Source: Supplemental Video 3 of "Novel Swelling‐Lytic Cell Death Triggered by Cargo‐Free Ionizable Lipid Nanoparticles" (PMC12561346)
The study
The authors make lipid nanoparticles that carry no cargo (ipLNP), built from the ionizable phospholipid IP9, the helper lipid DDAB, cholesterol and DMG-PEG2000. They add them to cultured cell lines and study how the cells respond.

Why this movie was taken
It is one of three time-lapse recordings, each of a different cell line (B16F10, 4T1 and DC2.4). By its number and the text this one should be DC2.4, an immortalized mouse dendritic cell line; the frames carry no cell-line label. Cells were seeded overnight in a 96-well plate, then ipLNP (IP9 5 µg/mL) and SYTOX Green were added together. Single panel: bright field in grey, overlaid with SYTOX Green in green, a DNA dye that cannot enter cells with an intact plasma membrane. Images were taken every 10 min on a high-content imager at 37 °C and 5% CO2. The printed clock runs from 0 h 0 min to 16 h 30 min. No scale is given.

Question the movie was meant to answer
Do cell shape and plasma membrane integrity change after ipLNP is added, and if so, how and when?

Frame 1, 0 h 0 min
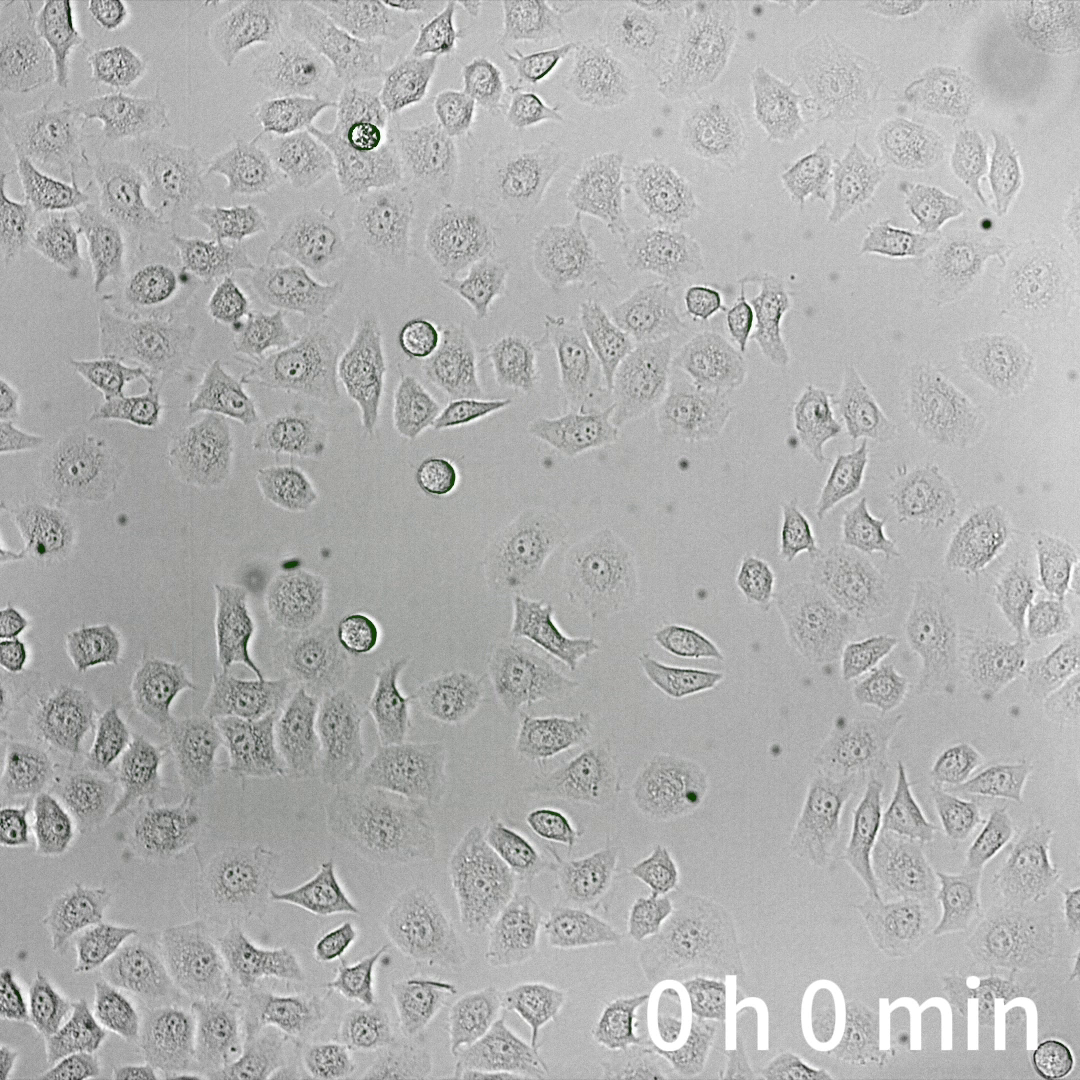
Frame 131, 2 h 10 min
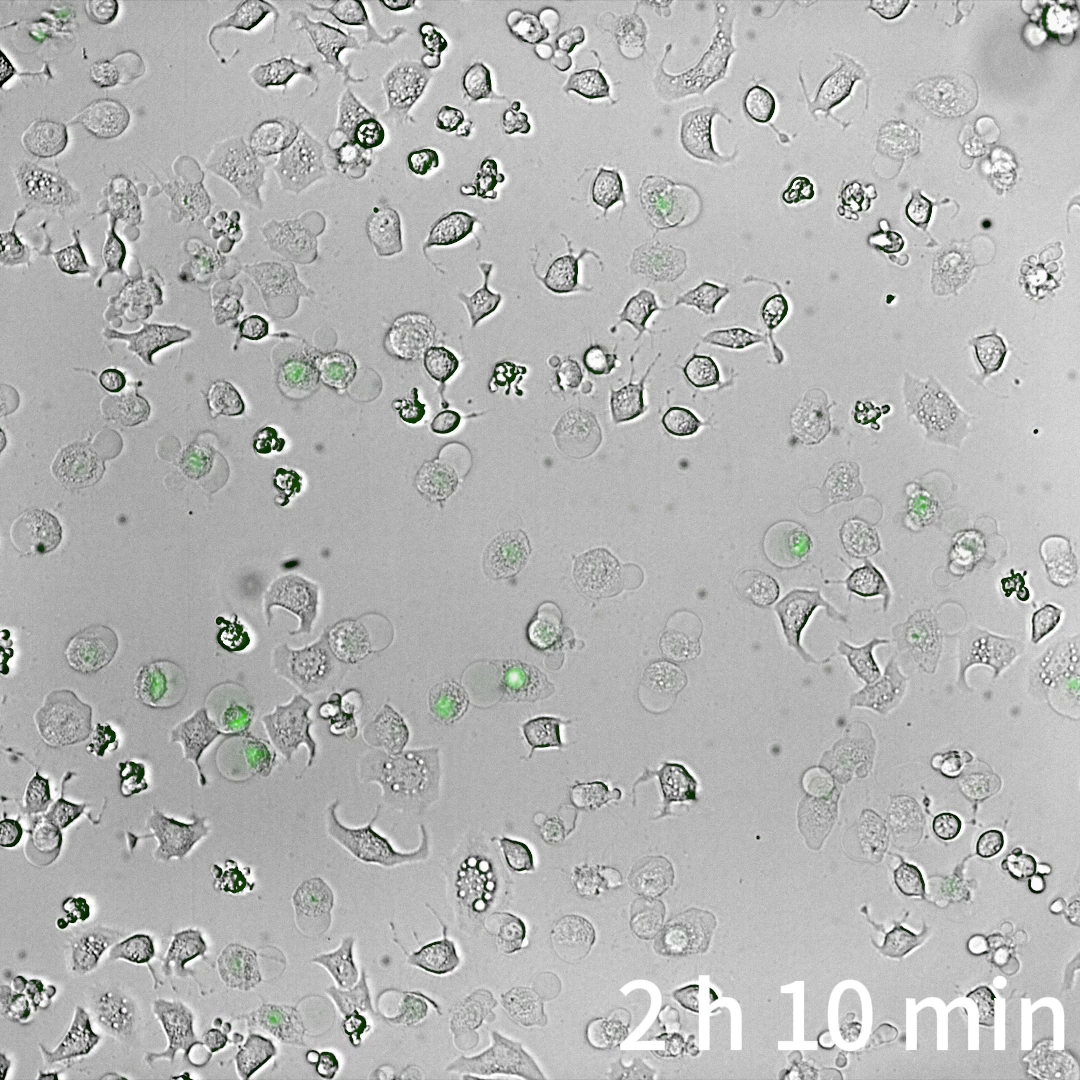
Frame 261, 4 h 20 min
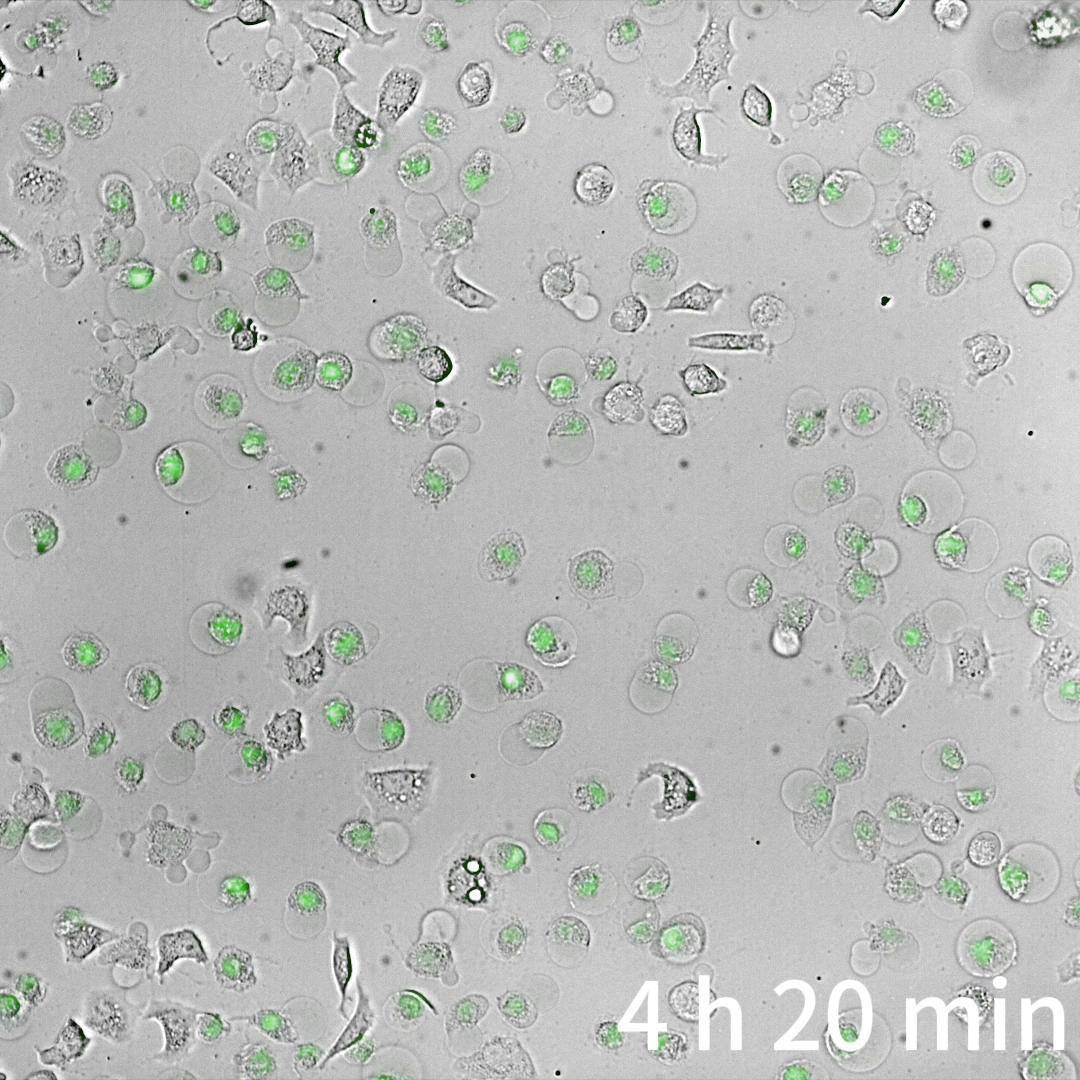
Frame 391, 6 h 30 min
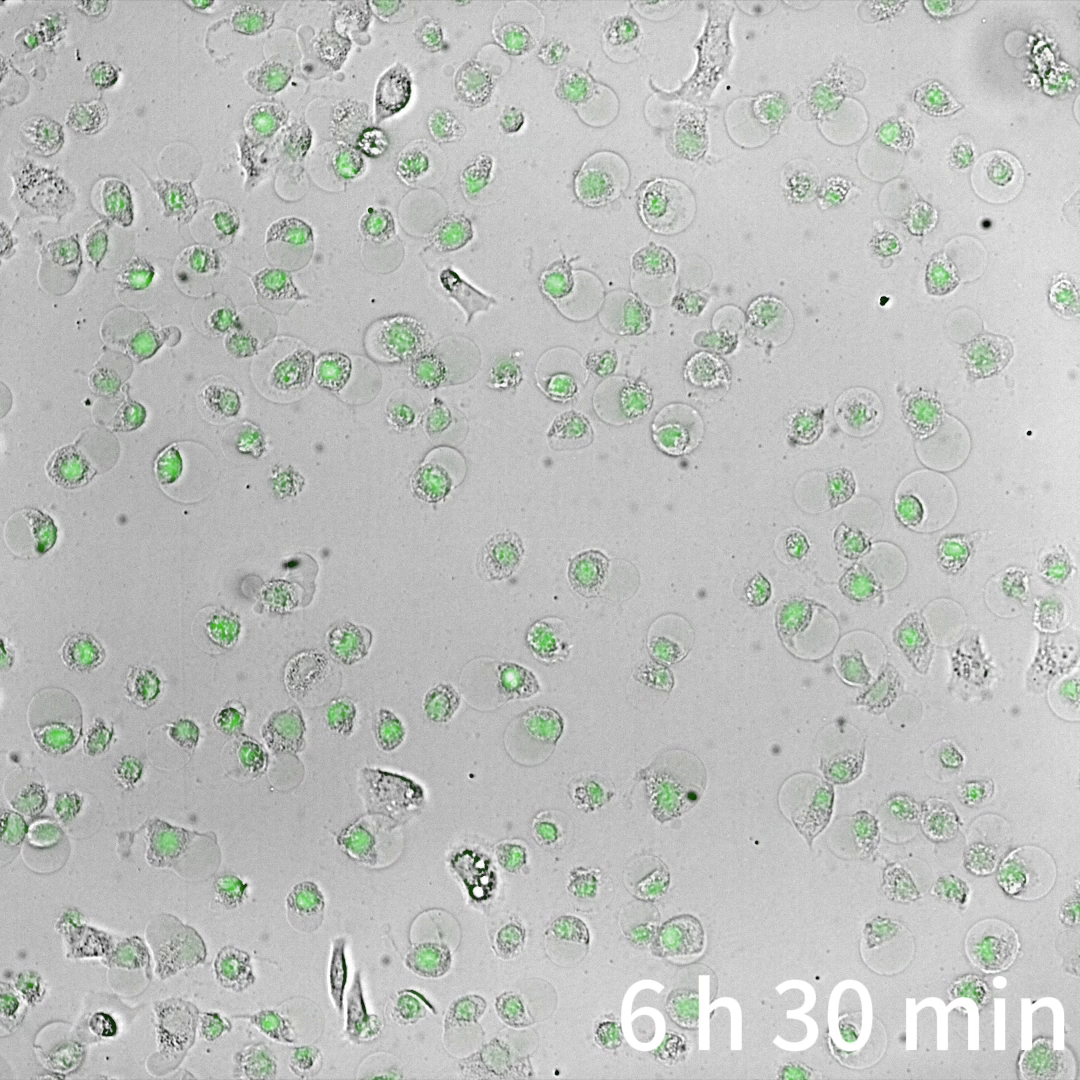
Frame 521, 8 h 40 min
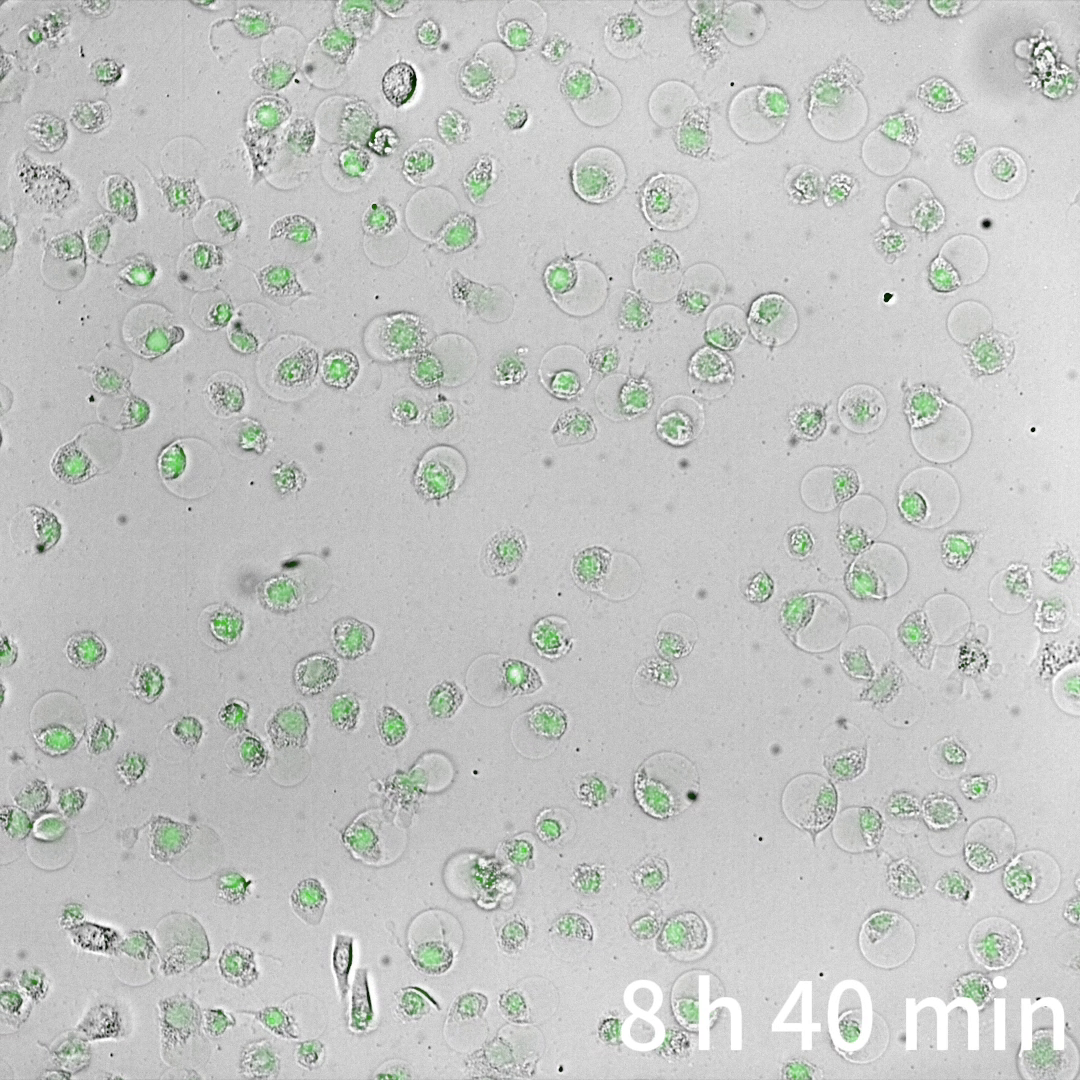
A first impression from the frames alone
Two vacuolated cells stay attached and dye-excluding for over 6 h, then both collapse at about the same time. The frames show two large flat cells acquiring prominent vacuoles in about the first 40-80 min. In the first, the vacuoles merge into a few large ones; the second keeps smaller perinuclear ones. Both exclude SYTOX while most cells die, and both contract between 6 h 30 min and 7 h. Ionizable lipids are known to act in acidifying endosomes. It is inference that swollen endosomes sequester the lipid or consume membrane stress and so delay commitment. Large size, which changes dose per volume, is an alternative. Two cells cannot establish the link.

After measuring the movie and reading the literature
Vacuolated cells often die late; protection is unproven
Two dendritic-line cells that filled with vacuoles did outlive most neighbours and collapsed in the same ten minutes, but vacuoles are common early and some vacuolated cells die fast, so one movie cannot tell whether vacuoles delay death or simply grow in cells that last.

The tests that would settle the mechanism (vacuole markers, blocking vacuolation, blind scoring over many fields) cannot be run on this movie, so whether vacuoles delay death stays open.

What is seen is solid for both named cells. After cargo-free lipid nanoparticles are added, one large flat DC2.4 cell gains a ring of vacuoles by 0 h 40, which merge into two or three by about 3 h. A second keeps a ring of smaller ones. Both are attached at 6 h 30 and contracted at 6 h 40, one image later; clear nuclear dye follows about one to two and a half hours after that. Most of the field is earlier: 94 of 149 cells take up dye between 2 and 5 h.

Do vacuoles go with late death? I timed 45 flat cells by eye. Classed at 1 h 20 to 1 h 40, 10 of 15 with coarse vacuoles last to frame 391 (6 h 30) or later, against 4 of 30 others (medians 7 h and 4 h 20; p=0.0008; p=0.002 without the two named cells). This supports the first reader, but I knew many fates, and an automated score, itself unreliable, did not reproduce it. Shuffled and scored at 0 h 40 and 1 h, the relation was not significant (rho 0.18, p=0.24). The trend was in the same direction, 7 of 17 against 7 of 28, and 45 cells cannot exclude a moderate effect. Early vacuoles are no guarantee: 6 of those 17 were dead by 4 h 20, 5 cells at 9 extra vesicle-bearing sites contracted by 1 h 30, and the paper's own example blebs at 100 min.

My reading, inferred, is that vacuolation is a shared early response and that vacuoles enlarge in cells that stay flat longest. Active protection or a common cause, such as uptake level, remain possible. Projected area did not explain survival, with rough segmentation. The joint collapse needs no signal: two other cells have collapsed by the image 20 min later, and death times are uncorrelated at that spacing, though the closest pairs give an uncorrected p=0.037.

The frames inspected of B16F10 and 4T1 show no such rings; these are not controls. The paper reports vacuoles as a step before death (Fig 4e,f), but in what I read not the slow minority. Vacuole fusion linked with survival is known in detached epithelial cells, and mixed fates after lysosomal damage in fibroblasts.

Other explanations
1. Coarse vacuoles delay death by sequestering lipid or buffering damage (about 17%). For: the later-stage counts, 10 of 15 against 4 of 30. Against: early-dying vacuolated cells and the non-significant early score. Cause untested.
2. A different uptake level or cell state sets both vacuole growth and survival (about 20%). Not testable here.
3. Cell size, i.e. dose per volume (about 8%). Projected area at frame 81 is unrelated to death time (rho 0.005, 149 cells; -0.04, 45 flat cells), and the later vacuole association survives correction for it (partial r 0.51). The segmentation merges cells and misses faint lamellae, so exclusion is weak.
4. The shared collapse time reflects a signal between the cells (under 5%). Two further cells (49 and one near x 465, y 305) have collapsed by the image 20 min later; 3 of 78 pairs among 13 late cells share a 20-min bin. Neighbour death times are uncorrelated at 90-130 px (254 pairs, p=0.22). Against chance: 38-60 px gives p=0.037 (64 pairs), uncorrected over 5 bins and open to signal contamination.
5. Focus, drift or splice artefact: rejected for the vacuoles, which persist and merge over many images.

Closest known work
Nearest opened: PMC12561346, the source paper: same movie, vacuoles as a step before lytic death. Left as new: only the slow, coarsely vacuolated minority and its unblinded association with later death.
PMC11542918 (opened, passages): vacuoles coalesce into a giant vacuole and suppressing it leads to death of detached epithelial cells. Same: vacuole fusion linked with survival. Differs: trigger, and it has a causal test.
PMC7224388 (opened, passages): after LLOMe lysosomal damage almost half the fibroblasts die and the rest recover through ESCRT repair and lysophagy. Same: heterogeneous fate after lysosomal injury. Differs: agent, recovery rather than delay.
Not opened (abstract openings only): PMC3466311, vacuoles probably from dilated lysosomes with lysosomal death; PMC3118192, methuosis, vacuolization ending in rupture; PMC12217163, galectin and ESCRT recruitment at LNP endosomes.

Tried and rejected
Automated bright-spot score: confounded by halos and granules. Automated SYTOX onset as sole death time: fails for cells that move, dim nuclei and dark pixels shown green, so the 45 flat cells were timed by eye. Area as covariate: no effect, weak segmentation. Neighbour-correlated death: not convincing. Masked early score: negative, with a trend in favour of the first reader; masking imperfect because I had already seen the cells. My earlier wording that vacuoles do not foretell death was too strong for a non-significant result in 45 cells and is withdrawn.

